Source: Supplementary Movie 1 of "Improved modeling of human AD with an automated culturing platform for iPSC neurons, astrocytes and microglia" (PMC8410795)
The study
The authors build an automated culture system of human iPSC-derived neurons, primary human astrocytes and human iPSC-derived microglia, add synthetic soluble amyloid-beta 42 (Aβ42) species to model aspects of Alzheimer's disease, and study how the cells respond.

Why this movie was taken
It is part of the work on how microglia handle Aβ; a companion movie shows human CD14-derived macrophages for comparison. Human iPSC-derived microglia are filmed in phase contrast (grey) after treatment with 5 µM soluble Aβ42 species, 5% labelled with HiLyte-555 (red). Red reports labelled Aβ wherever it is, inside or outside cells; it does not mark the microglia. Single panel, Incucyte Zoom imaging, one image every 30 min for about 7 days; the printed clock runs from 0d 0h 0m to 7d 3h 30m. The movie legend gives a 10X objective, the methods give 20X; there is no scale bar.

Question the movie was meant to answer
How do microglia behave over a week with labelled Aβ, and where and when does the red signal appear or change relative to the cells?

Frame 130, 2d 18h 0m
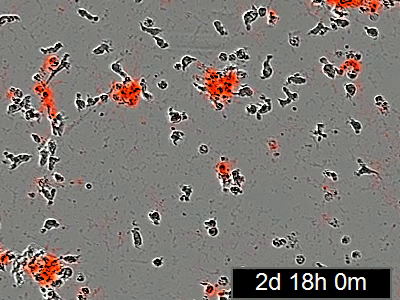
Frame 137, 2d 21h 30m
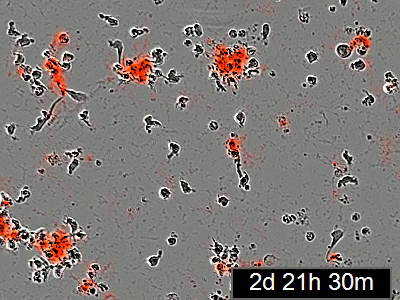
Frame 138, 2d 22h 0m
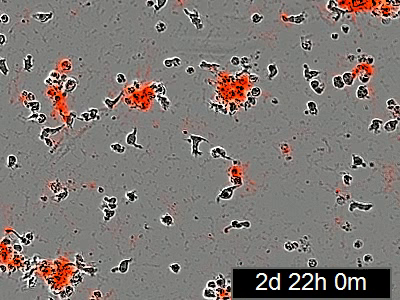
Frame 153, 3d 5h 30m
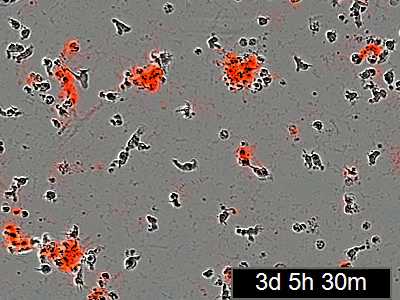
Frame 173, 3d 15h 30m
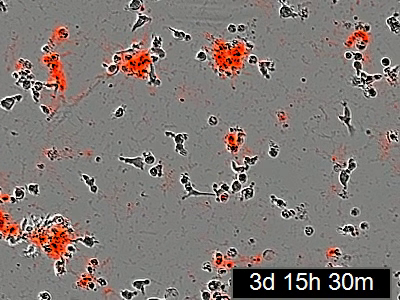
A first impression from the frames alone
Microglia dock persistently on one side of the left core, the side facing its neighbour. Seen: in most sampled close-ups from about day 2 onward, the cells gripping the left core sit on its right or upper-right side. Its smooth lower edge is usually bare, although the cells themselves change from frame to frame. Exceptions occur: cells also sit lower left at 4d 15h, along the lower edge at 5d 5h 30m and to the left at 7d 1h. From about 6d 8h the same side becomes the gap that fills with cells. The notes describe visits and bridging but not this lasting polarity. Inference: attractants from two deposits may add up in the gap, arrested cells at that corner may act as a beacon, or Aβ there may be looser or fresher. Random visiting would be expected to spread cells around the whole rim.

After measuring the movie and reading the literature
Microglia keep favouring one side of amyloid clump
In one filmed amyloid clump, microglia kept gathering on the same side for about four to five days; a pull from the neighbouring clump is not supported, but in two movies (7 and 11 clumps) the sides holding more cells tended to gain more labelled amyloid, with cause and effect untested.

The tests that would settle cause (perturbing the cells, tracking individuals, raw fluorescence) could not be run, so what follows is where cells and amyloid are, not why.

The reader saw something real, at one core in one movie. From day 2 to day 7 the upper-right rim of the left core was occupied 60% of the time and its lower edge 22%. The upper-right exceeded the bottom in 91% of 254 frames, a difference that survives correction for autocorrelation. Occupied pixels correlate only 0.12 between successive frames, as expected if cells come and go, though segmentation flicker contributes. The preference had a beginning: before day 2 cells favoured the bottom (57% against 28%), and the new side is clear only from about frame 138.

The proposed reason, that microglia turn toward the neighbouring deposit, is not supported. The deposit nearest to the left core lies on its other side and is not faced. Only 2 of 5 separated nearest-neighbour directions in this movie are above the median, and the right core's facing bias vanishes if stationary cells are counted. Evidence is not all one way: the two central cores do face each other by moving cells, and in Movie 3 nearest neighbours are faced at 9 of 12 cores by texture, but not significantly in the green channel.

A somewhat better correlate is the deposit's own growth. At the left core the docked side gained most cell-free red. Early docking and growth to the end of the movie were positively related in 5 or 6 of 7 deposits here, depending on how red was measured, and in 10 of 11 in Movie 3. With non-overlapping windows the relation is weaker (0.29 and 0.28), and without the left core it is not significant in this movie (p=0.08). There are clear exceptions: the right core's busiest sector lost red, and docking before day 2 pointed the wrong way at the left core itself (-0.90). Growth also precedes docking, about as strongly in most tests. Cells may add Aβ, prefer fresh Aβ, or both.

The paper already says that microglia move in and out of plaques and build them, and Supplementary Fig. 8C marks cells joining and leaving what look like these two plaques. No passage or figure I viewed asks which side they use. Seeding and compaction by microglia and chemotaxis to aggregates are known. What is left is one well-measured lopsided core and a modest, uncorrected sector-level association in two movies, worth testing with raw images and cell tracking.

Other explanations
1. Attraction toward neighbouring deposits (reader's idea), about 15%; not supported but not excluded. For: left to right core percentile 0.90, right to left 0.92; 10 of 16 directed pairs in Movie 1 above the median; Movie 3 texture, nearest neighbour, 9 of 12. Against: only 2 of 5 non-touching nearest-neighbour directions in Movie 1 are above the median; the left core's nearest deposit is the column on its LEFT (gap 51 px, against 60 px to the right core), percentile 0.50; right to mid 0.18, mid to right 0.19, left column to left core 0.14. The right core's facing side equals its far side when static cells are counted (0.72 v 0.73, z=-0.2). The left core's bias was reversed before day 2 with the same layout. Movie 3 green: 7 of 11, not significant.

2. Beacon: docked cells attract others, about 15%. Compatible with persistence at the left core; across cores early-to-late persistence is not significant (rho 0.25, p=0.10). Needs perturbation or tracking; not run.

3. Fixed substrate or Aβ-texture feature, about 10%. Early red level does not predict later docking (rho about 0), but hidden features cannot be excluded.

4. Random visiting, under 5%: z=5-10 at the left core.

5. Stuck or dead cells, under 5%: bias remains with static texture subtracted.

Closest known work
Nearest, opened: PMC8410795 (source). Same: microglia visiting and building these plaques. Left as new: the lasting one-sided docking at one core and the sector-wise link to red growth.

PMC11621353 (opened, keyword passages): microglia seed plaques early and compact them later, by depletion in mice; no side-of-plaque result in the passages read.

PMC2878297 (opened, keyword passages): time-lapse of BV-2 microglia migrating to and surrounding Aβ aggregates, with TGF-β1/CCL5 control; no one-sided docking in the passages read.

PMC4370641 (opened, keyword passages): new plaques precede microglial activation; no neighbour or side bias in the passages read.

PMC13416574 (opened, keyword passages): "polarization" means activation state; unrelated.

Search-result abstracts only: PMC8737330 (microglia carry Aβ into unaffected tissue; consistent with cells adding Aβ); PMC5468952 (title says microglia limit plaque expansion; contrasts with growth where cells dock); PMC10570140 (VCAM1-ApoE chemotaxis to plaques).

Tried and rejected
Facing-neighbour bias: inconsistent; two touching left deposits (0.89, 0.94) set aside because their shared gap is uninformative. Movie 3 texture in short gaps may include the neighbour's own cells, and a bright streak lies between two cores. Low early red as the docking cue: rho with growth 0.14 (p=0.19) masked, 0.31 (p=0.03) unmasked; red level does not predict later docking. Lasting polarity at every core: not significant (0.25, p=0.10); docking before day 2 does not persist to mid-movie (0.08, p=0.30). Docking before day 2 against red level at days 2-3.5: 0.32 (p=0.007) masked but 0.20 (p=0.09) unmasked. Red-channel view uninformative because phase dominates it. Many correlations, no multiple-testing correction; overlay compression and saturation; Movie 3 red not limited to cell-free pixels although cells carry HiLyte.

